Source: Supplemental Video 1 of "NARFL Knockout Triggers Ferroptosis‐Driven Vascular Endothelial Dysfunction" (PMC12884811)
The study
The authors ask what the protein NARFL, a component of the machinery that assembles iron-sulfur proteins in the cytosol, does in vascular endothelial cells. They use zebrafish, mice, patient samples and a cultured human endothelial line, HPMEC, in which NARFL was disrupted with CRISPR/Cas9.

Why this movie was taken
It appears to be one of two movies cited with the microscope observation of wild-type HPMEC and NARFL-mutant HPMEC in culture. The caption gives only a number, so whether these cells are wild type or mutant is not certain. The supplement's own descriptions of numbered zebrafish swimming videos do not match these frames, which show cultured cells. Single panel, transmitted light; no fluorescent marker or drug treatment is mentioned for this movie. No clock, scale bar or label is visible in the first and last frames, and the frame interval and total duration are not stated.

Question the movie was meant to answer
How do the shape, internal appearance and behaviour of these cells change, if at all, over the recording?

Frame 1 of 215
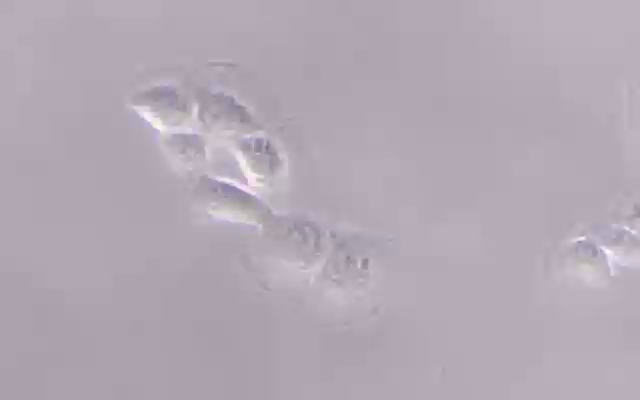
These are human pulmonary microvascular endothelial cells, which in a vessel form a thin, sealed lining. In culture they flatten through integrin adhesions, crawl by pushing out actin-driven lamellae, and join neighbours through VE-cadherin junctions. NARFL helps deliver iron-sulfur clusters to cytosolic and nuclear proteins, including enzymes of DNA replication and repair and the iron sensor IRP1, so its loss could disturb iron balance, redox state and division. The movie asks whether such stress appears in shape or behaviour, but the genotype here is uncertain.

At the start, the culture is sparse: about seven cells form an elongated island, with part of a second island nearby and bare substrate between them. The cells hold together, yet the island is not sealed, since a gap remains among the cells at one end. Several of these cells are compact and thick, as their bright phase edges show, and one beside them is drawn into a spindle. At the opposite end, two cells are flatter, with granular interiors and a thin, faint skirt that is probably a spreading lamella. The grains could be vesicles, mitochondria or lipid droplets; without a marker they cannot be told apart. No cell is clearly blebbing or fragmenting, so the island looks attached and probably alive, though one frame cannot show whether it is moving.

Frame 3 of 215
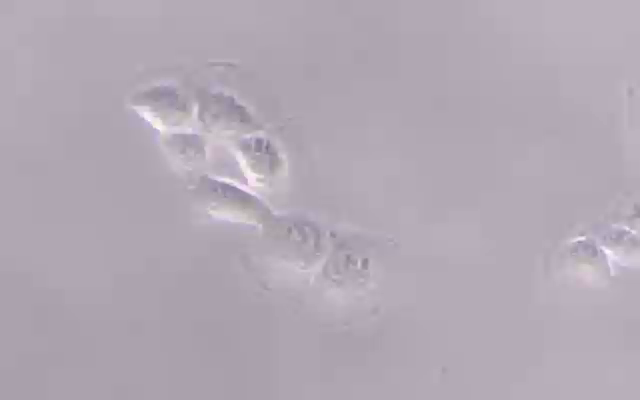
The endothelial cells hold their shapes and positions because these first frames are copies of one image, not because the system is at rest. The compact cells stay thick, the spindle-shaped cell keeps its bridge to the flatter pair, and the gap inside the island neither closes nor widens. The thin skirt around the flatter cells does not advance or retract. Their grains look slightly crisper, but only as the video encoding sharpens the same picture, so this is not evidence of organelle transport.

This stillness therefore cannot be read as a balance between adhesion to the substrate and pulling between neighbours. Endothelial cells elsewhere usually take many minutes to move noticeably, while lamella ruffling can be faster; neither could be seen within a single image. The lack of movement says nothing yet about a NARFL defect.

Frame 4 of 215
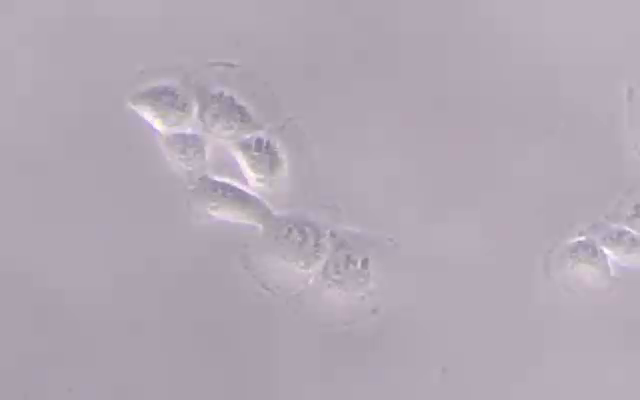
The cells do not visibly move in this one step: the cell bodies, the bridge formed by the spindle-shaped cell and the open gap all stay where they were. The picture is simply better resolved, probably by the video encoding, so fine detail that appears here should not be read as growth.

That detail does refine the first note. The thin skirt is not limited to the flatter pair, because faint arcs also lie well outside the compact cells and around the nearest cell of the second island. These cells are therefore probably thick only around the nucleus and organelles, with a broad, very thin lamella spread on the substrate beyond. In other spreading cells, such a sheet is built by branched actin and anchored by integrin adhesions, and its darker rim is often a ruffle. The lamellae seem to face outward toward bare substrate, as expected when contact with neighbours restrains protrusion, but whether these edges are advancing is still unknown.

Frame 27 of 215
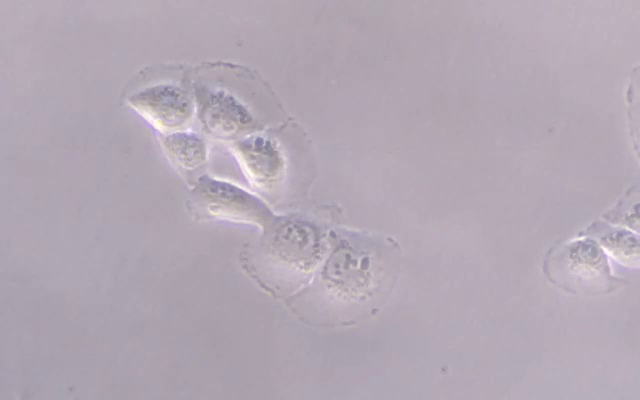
The endothelial cells do not change over these 23 frames: no lamella edge advances or retracts, the gap keeps its shape, and no grain moves. The frames look like one image held on screen, so they cannot show whether the cells are quiet or crawling.

The cleaner picture, which is encoding rather than growth, confirms the broad lamellae. They wrap the island's outer side as continuous sheets, each meeting its neighbour's along a thin line, probably a contact or slight overlap. Junction proteins cannot be judged without a marker.

One upper cell also looks polarised: its round, probable nucleus lies toward the gap, while granular cytoplasm sits on the lamella side. Migrating cells elsewhere often place the nucleus rearward in this way, but a single image cannot show whether this cell is travelling. To refine the first note, the large dark bodies in the outermost flat cell may be nucleoli rather than cytoplasmic grains, whereas those beside the gap could be vacuoles or lipid droplets. Neither identifies the genotype.

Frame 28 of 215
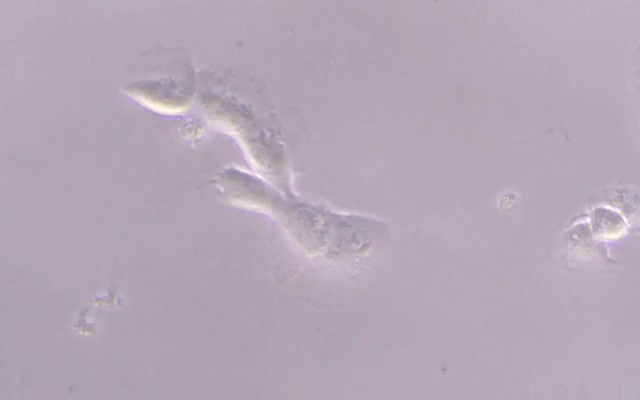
The island has lost part of its ring and is pulling into a narrower chain. The small cell that helped close the gap has shrunk into a granular clump. The whole view has shifted slightly, and allowing for that the clump sits where the cell was, so collapse in place, probably death, fits better than detachment and departure. The spindle-shaped cell has lost that bridge and drawn its free end back toward the flatter pair, ending in fine spikes, which may be retraction fibres or filopodia. The gap now opens onto bare substrate, while the cell opposite has stretched toward the flatter pair, perhaps because actomyosin tension is no longer balanced. That pair looks more compact, but softer focus may hide its lamellae.

In the second island one cell is rounder and brighter-edged, from mitosis or weakened adhesion, while the cell beyond it is granular and still attached. New clumps elsewhere could be dead cells or drifting debris.

So much change in one step implies a long time jump; the earlier stillness was probably one image held on screen, not quiet cells. Genotype remains unresolved.

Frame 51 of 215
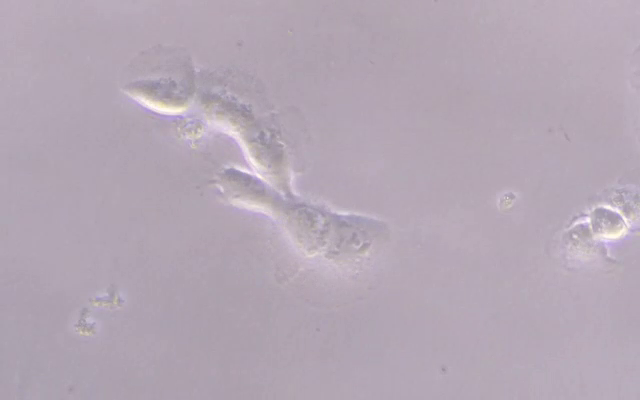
The endothelial cells do not visibly change over these 23 frames: the chain, the spindle-shaped cell's spiked end and the granular clump all stay exactly in place. A second standstill right after an abrupt rearrangement supports the idea that single time points are held on screen, so this stretch says nothing about how active the cells are.

The clearer picture does correct the last note: the flatter pair has kept a broad lamella, whose faint curved rim lies well out on the substrate. The upper cells also keep their outer sheets, while their gap-facing sides are smooth, thick and concave. The cells therefore probably remain anchored outward by integrin adhesions, while actomyosin tension bows the free inner edge.

In the second island, the bright cell is pressed against its neighbours and has a textured interior with no visible chromosome plate. That gives no positive support for mitosis, but does not exclude it; poor spreading is also possible.

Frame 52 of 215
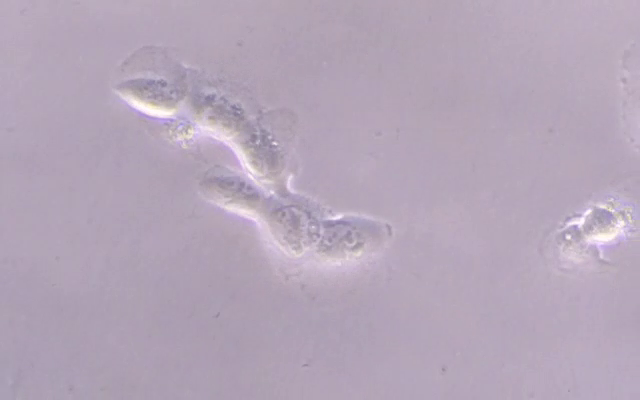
The spindle-shaped endothelial cell has switched its free end from spikes to a smooth, rounded lamella, which reaches slightly farther onto bare substrate. Its front is probably driven by branched actin again, so the earlier spikes look like part of a changing edge rather than a lasting retraction. Its other end still joins the flatter pair, and the chain keeps its overall order, with the last upper cell tethered to that pair by a short, concave neck. That upper cell also shows a clear rounded lobe on its outer side. The pair's broad outer rim is now hard to trace, from partial retraction or a focus change.

The granular clump stays against the upper cells, as a dead cell or sticky remnant would. The isolated clumps on open substrate have gone, favouring loose debris over attached cells.

The second island changes too. The cell beyond the bright one has lost its continuous, flat outline, and a cluster of bright granules takes its place. That cell has probably collapsed or fragmented, like the small cell of the main island, though debris settling on it could look similar. The bright cell is less evenly round, without a visible division.

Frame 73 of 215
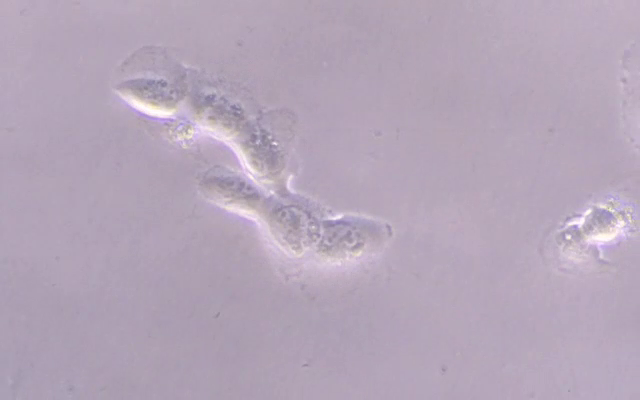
The endothelial cells do not visibly change over this interval: the spindle-shaped cell's rounded lamella, the concave neck joining the two halves of the chain and the bright cell of the second island all stay in place. This third standstill again fits a single held time point, so it cannot tell us whether the cells are quiet or active.

The still does sharpen the cells' internal anatomy. The flatter pair show oval, probably nuclear outlines containing several dark bodies, which look like nucleoli, and small round vesicles or vacuoles lie between them. Neither cell shows visible chromosome condensation or fragmentation, so both look like interphase cells. The outermost cell ends in a small dark fold, probably a ruffle at a lamella edge. Beyond the pair, only faint marks can be followed, not the earlier continuous rim, so partial lamella retraction remains plausible, but a focus difference could still explain it.

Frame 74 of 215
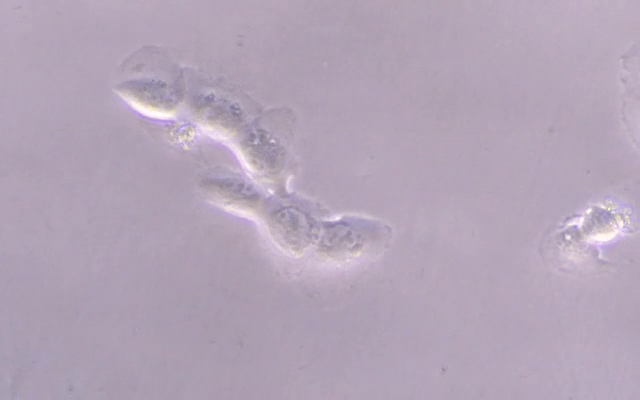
The endothelial cells are remodelling their edges without travelling. The chain, its concave neck and the gap hold their places, but this is a new time point. A small dark streak has appeared in the uppermost cell's lamella, probably a ruffle or membrane fold. The spindle-shaped cell keeps its reach, but its rounded free end has become fainter and its body tapers to a darker streak, so the lamella has probably thinned or partly folded back. The outermost cell's dark fold has largely faded, which supports a transient ruffle. Actin is probably turning over while adhesions hold the cells. The dark grains in the upper cells look regrouped and the small vesicles between the flatter pair less distinct, but this image is softer, so organelle movement is uncertain.

The granular clump remains attached while loose debris has shifted. The second island's bright cell is still rounded and undivided, weakening the case for mitosis if the interval is long. The small change also qualifies my long-jump inference: the earlier rearrangement may have been a faster event, or the intervals may be unequal.

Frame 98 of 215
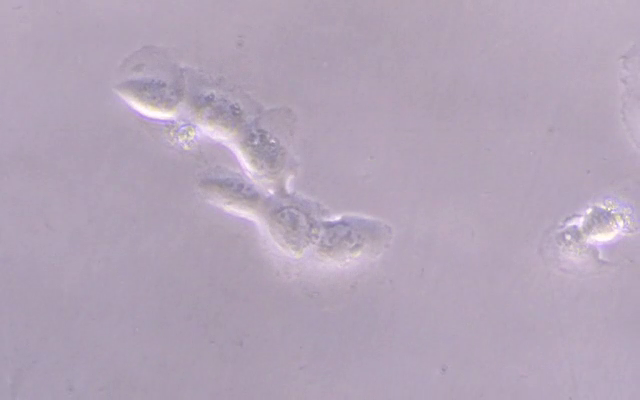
The endothelial cells do not visibly change over this interval: the chain, its concave neck, the grains in the upper cells and the second island's rounded cell all keep their places. This fourth standstill again fits one held time point, so it says nothing about cell activity or a NARFL defect.

The still does refine the last note: a faint, uneven fringe surrounds the spindle-shaped cell's dark free end, so its lamella has probably thinned rather than folded back completely. The small vesicles between the flatter pair also remain, making their loss unlikely. Above the second island, a thin scalloped margin at the edge of the field is probably the lamella of another, well-spread cell. If so, the substrate supports broad spreading, and the rounded cell's poor spreading more likely reflects its own state or local adhesion.

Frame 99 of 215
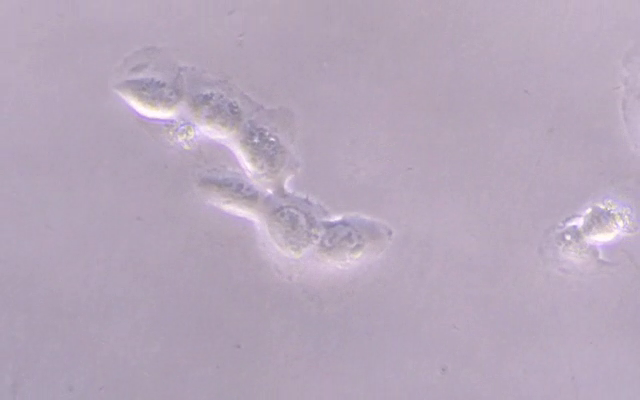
The endothelial cells are again reworking their edges while their bodies stay put, and this is a new time point. The last upper cell's rounded outer lobe has lost its sharp outline and now blends into a lower, more irregular sheet, so that protrusion probably flattened or partly withdrew. A small dark tip has returned at the outermost cell's end, and a dark streak is clearer in the uppermost cell's lamella; both look like ruffles, where actin lifts membrane that has not adhered. Short, dark projections are also clearer along the free edge beside the neck, possibly small ruffles or filopodia.

The neck itself holds, its free side still concave, as expected if contractile tension persists between anchored cells. Bright vesicles in the upper cell have shifted slightly, and the outermost cell's nuclear dark bodies look rearranged, though focus could contribute to both. The well-spread cell at the edge of the field has a smoother margin, suggesting that it too is remodelling. The second island's rounded cell remains undivided, further weakening mitosis.

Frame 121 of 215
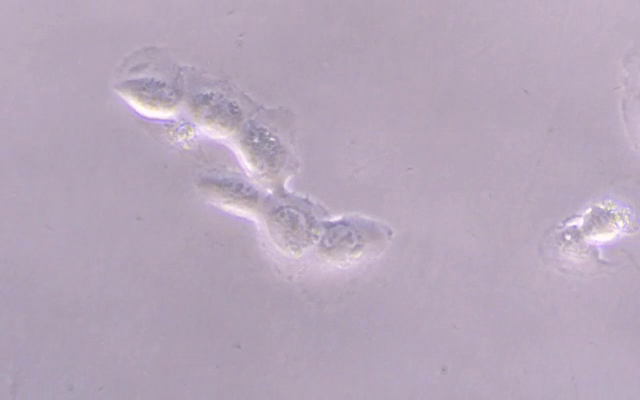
The endothelial cells do not visibly change over this interval. The chain, its concave neck, the outermost cell's dark tip and the second island's rounded cell all stay exactly in place, even the ruffles that differed at the last new time point. This fifth standstill fits another held image. New states have appeared about every 22 to 25 frames, so the movie probably samples only about nine or ten moments, too few to follow individual ruffles or vesicles continuously.

In the second island, the cell beside the rounded one holds a bright, vacuole-like body and still has a thin, faint skirt, probably a lamella. It can therefore probably still spread, which supports a local problem in the rounded cell rather than a poor substrate. The refractile grains at that rounded cell's far side lie where its other neighbour was, so they are most likely that cell's remains; blebs or stuck debris cannot be excluded from a still image. None of this indicates genotype.

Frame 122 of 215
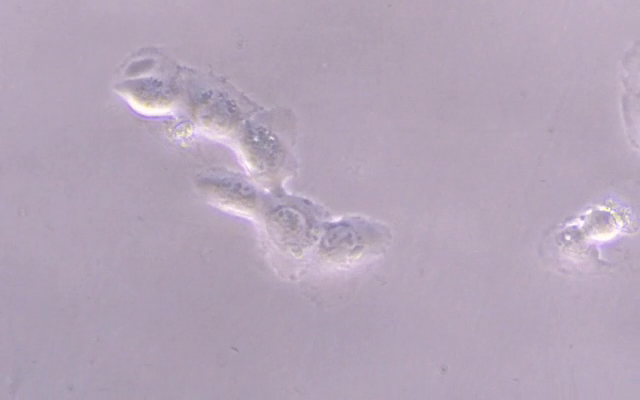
The endothelial cells keep remodelling their thin edges at this new time point while adhesions hold the bodies in place. In the uppermost cell, the dark streak in the lamella has become a compact oval patch, darker than bare substrate, so it is probably a thick membrane fold rather than a hole. The outermost cell's dark tip has faded again, consistent with a short-lived ruffle. The short projections beside the neck have given way to a smoother edge with one dark spot, while the neck stays joined and concave, so tension probably persists.

Beneath the middle flat cell, a rounded lamella with a rim is now distinct, which weakens the earlier suggestion of lasting retraction; sharper focus may contribute. Bright grains at that cell's lower end have regrouped slightly.

The second island's rounded cell looks smoother but remains undivided, and its grains are more loosely clustered, as shifting debris or blebs could be. Its neighbour keeps its skirt.

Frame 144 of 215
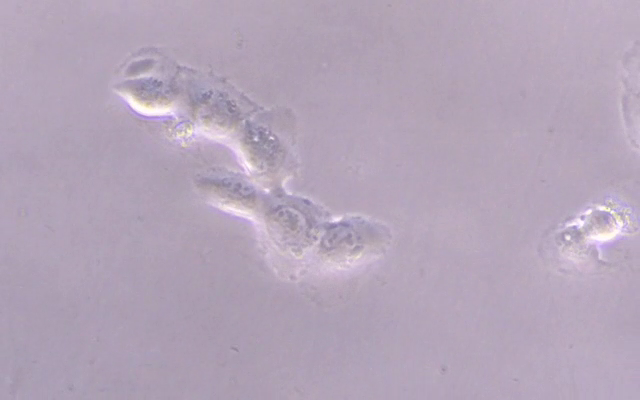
The endothelial cells do not visibly change over this interval: the chain, its concave neck, the oval patch in the uppermost cell's lamella and the second island's rounded cell all stay exactly in place. This sixth standstill again fits one held time point, so it cannot show whether adhesion, contraction or organelle transport is active.

The still does add to the picture of the flatter pair. Beyond the middle cell's newly distinct rounded lamella, a fainter, mottled patch lies farther out on the substrate. It may be the last thin part of the earlier broad sheet, or membrane remnants left behind as the edge drew back, so partial retraction is still possible. The outermost cell's free end carries a fine, uneven margin with small dark marks, probably minor ruffles or adhesion sites along an edge that is still spread. Both cells keep intact, probably nuclear outlines with dark bodies, as in interphase. Genotype remains unresolved.

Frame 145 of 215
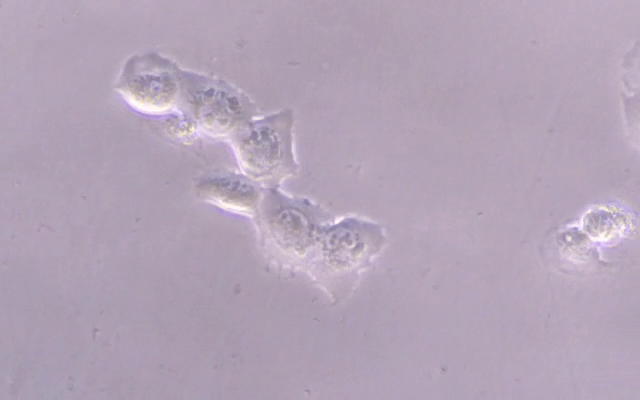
The endothelial cells seem to have shifted from soft, ruffling margins to taut, angular ones, as if contraction now outweighs protrusion between a few firm adhesions. In the last upper cell, the broad outer sheet has become a corner with straight or slightly concave, bright edges, probably where actin bundles pull between anchored points. The outermost cell's free end is also more angular. Below the flatter pair, the membrane now tapers to a point, with short stubs along the middle cell's margin that could be retraction fibres. That point lies where the mottled patch was, so the patch was probably attached lamella rather than left-behind remnants. Sharper focus may exaggerate these edges.

The uppermost cell's oval patch has gone, supporting a transient fold, and its granular body now shows a probable nucleus. The neck persists, so the chain remains joined. In the second island, the rounded cell is more granular and still undivided, and a clear, smooth dome bulges from one side, probably a bleb, where pressure lifts membrane off the actin cortex. Genotype remains unresolved.

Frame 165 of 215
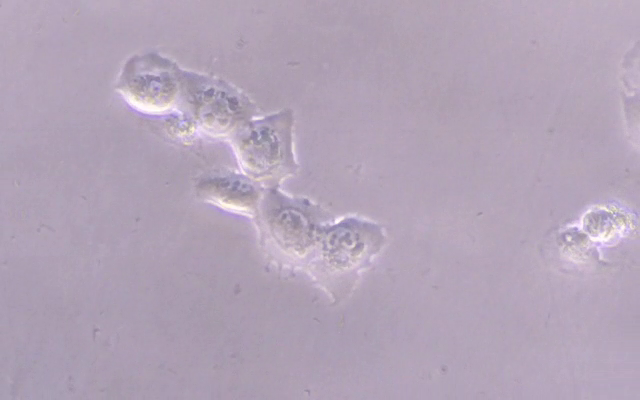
The endothelial cells do not visibly change over this interval: the last upper cell's sharp corner, the concave neck and the pointed membrane below the flatter pair all stay exactly in place. This seventh standstill fits one held time point, so it cannot show whether the taut edges are still tightening or relaxing.

The still does qualify my last note, because the angular, contracted look is not shared by the whole chain. The uppermost cell keeps a broad lamella with an uneven dark rim, probably still ruffled, although its outer side also ends in a small anchored point. The next upper cell's outer edge is finely serrated, as short retraction fibres or small protrusions would be. The balance between protrusion and contraction therefore probably differs from cell to cell, rather than reflecting one collective contraction.

The spindle-shaped cell is thick along one side, with dark inclusions in a row, and remains joined to the pair. Genotype remains unresolved.

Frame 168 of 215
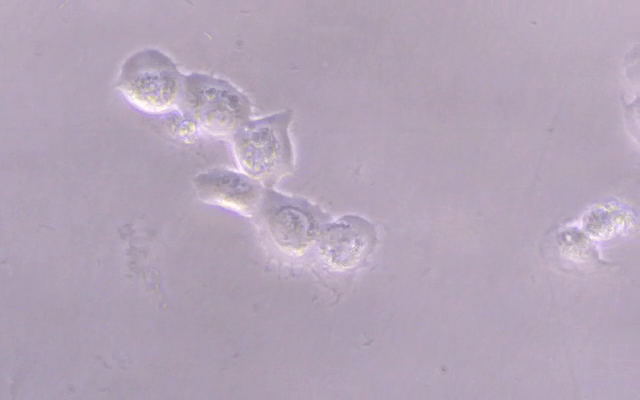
At this new time point the endothelial cells both contract further and begin to fill with round bodies. The outermost cell has lost its footing on its free side and drawn in. Its angular end is now a smooth, rounded outline, and the tapered membrane below the flatter pair has shrunk to faint, curved threads on the substrate. Those threads and the fine radial lines beside the middle cell are probably retraction fibres, left where adhesions released more slowly than the edge. The likely cause is contraction outpacing weakening integrin adhesion, though softer focus may hide a very thin sheet. The spindle-shaped cell has also lost its fringe and ends in a smooth, thick edge.

Discrete bright, round bodies now stand out in the three upper cells, most clearly in the last one, while the outermost cell's large dark bodies give way to fine bright grains. Swollen endosomes or lysosomes, or lipid droplets, are possible, with focus contributing. The last upper cell keeps its anchored corner, its outer side bowed inward, and the uppermost cell's lamella has become smooth and dome-shaped.

In the second island the undivided rounded cell has lost much of its bright phase edge, a possible sign of swelling or failing membrane. The mottled patch newly visible on bare substrate is probably drifting debris. Genotype remains unresolved.

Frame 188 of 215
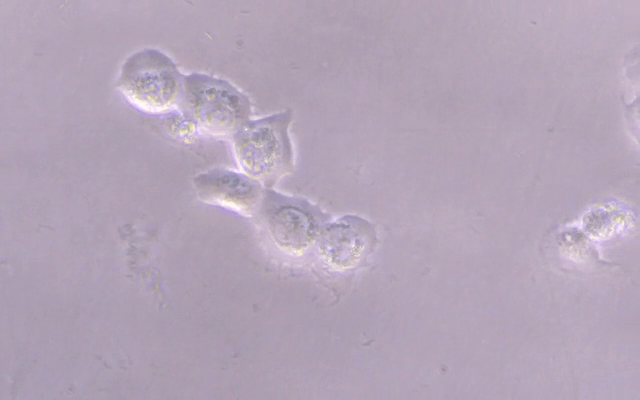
The endothelial cells do not visibly change over this interval: the last upper cell's anchored corner, the neck, the outermost cell's rounded outline and the second island's undivided cell all stay exactly in place. This eighth standstill again fits one held time point, so it cannot show whether the drawn-in cell is continuing to retract or starting to respread.

The still does qualify my last note, because the outermost cell has probably not lost its footing completely. A narrow, thin skirt still surrounds its granular body on the free side, and the curved threads below lie close to its margin, as retraction fibres still tethered to the cell would. The middle cell also keeps a pale apron fringed by short radial lines, so both cells probably remain attached over a smaller area. Its oval, probably nuclear outline is intact, and neither cell is clearly blebbing or fragmenting, so partial retraction is better supported than death. Genotype remains unresolved.

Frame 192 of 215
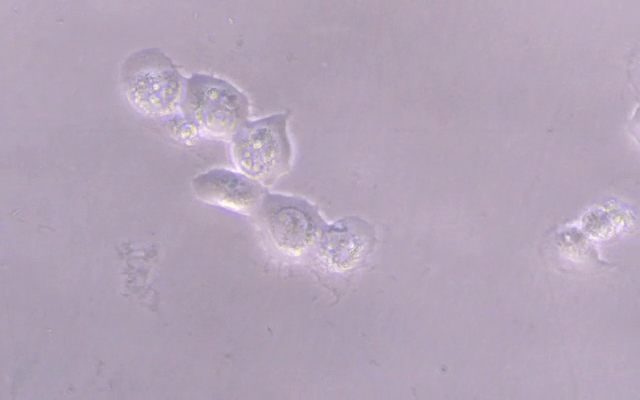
At this new time point the uppermost endothelial cell has changed most. Its small anchored point has withdrawn, the bright phase edge along its inner side has nearly gone, and the round bodies already present now crowd its interior. The bright edge reports thickness and density, so the cell has either flattened or taken up water. Its outline has not widened as plain spreading would require, so swelling with diluted cytoplasm, perhaps from early loss of membrane integrity, is at least as likely as relaxation. The second island's rounded cell dimmed in the same way one time point earlier. The uppermost cell still keeps a fainter, dome-shaped lamella and its neighbour contact.

The round bodies in the next two cells are also larger or brighter, from continued vacuole growth, organelle movement or focus. The last upper cell keeps its corner, but its margin beside the neck is rounder, suggesting local release of tension. The dark fold near the outermost cell's junction is clearer, perhaps a ruffle.

In the second island, the compact, granular body still lies beside bright, bleb-like spheres. Dying or blebbing is more plausible than division, but neither is established.

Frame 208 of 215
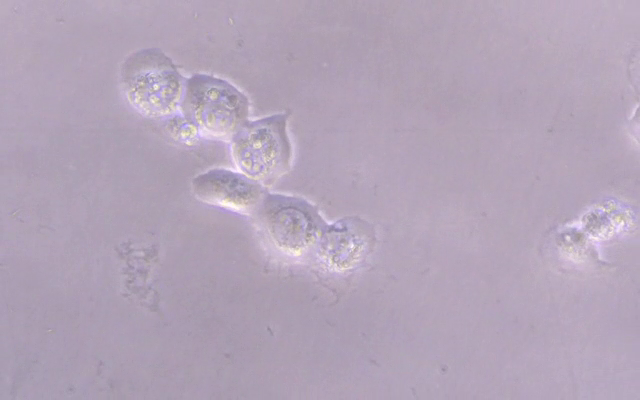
The endothelial cells do not visibly change over this interval: the last upper cell's anchored corner, the spindle-shaped cell's smooth end, the outermost cell's dark fold and the second island's lobed mass all stay in place. This ninth standstill fits one held time point, so it says nothing about the pace of vacuole growth or blebbing.

The still does refine the last note. The three upper cells hold many discrete, round, bright bodies, and the outermost cell is crowded with smaller bright grains. The middle cell, in contrast, shows an oval, probably nuclear outline with finer grains, and the spindle-shaped cell has only a few dark inclusions. Because these cells share one image, focus alone is a less likely explanation for the contrast, though differing cell height could contribute. The upper cells have probably accumulated swollen endosomes, lysosomes or lipid droplets. Stressed cells elsewhere do this, but so do cells taking up fluid, and neither cause identifies genotype. Their outlines remain continuous, so vacuolation alone does not establish death, but together with the uppermost cell's dimmed edge it makes injury more likely.

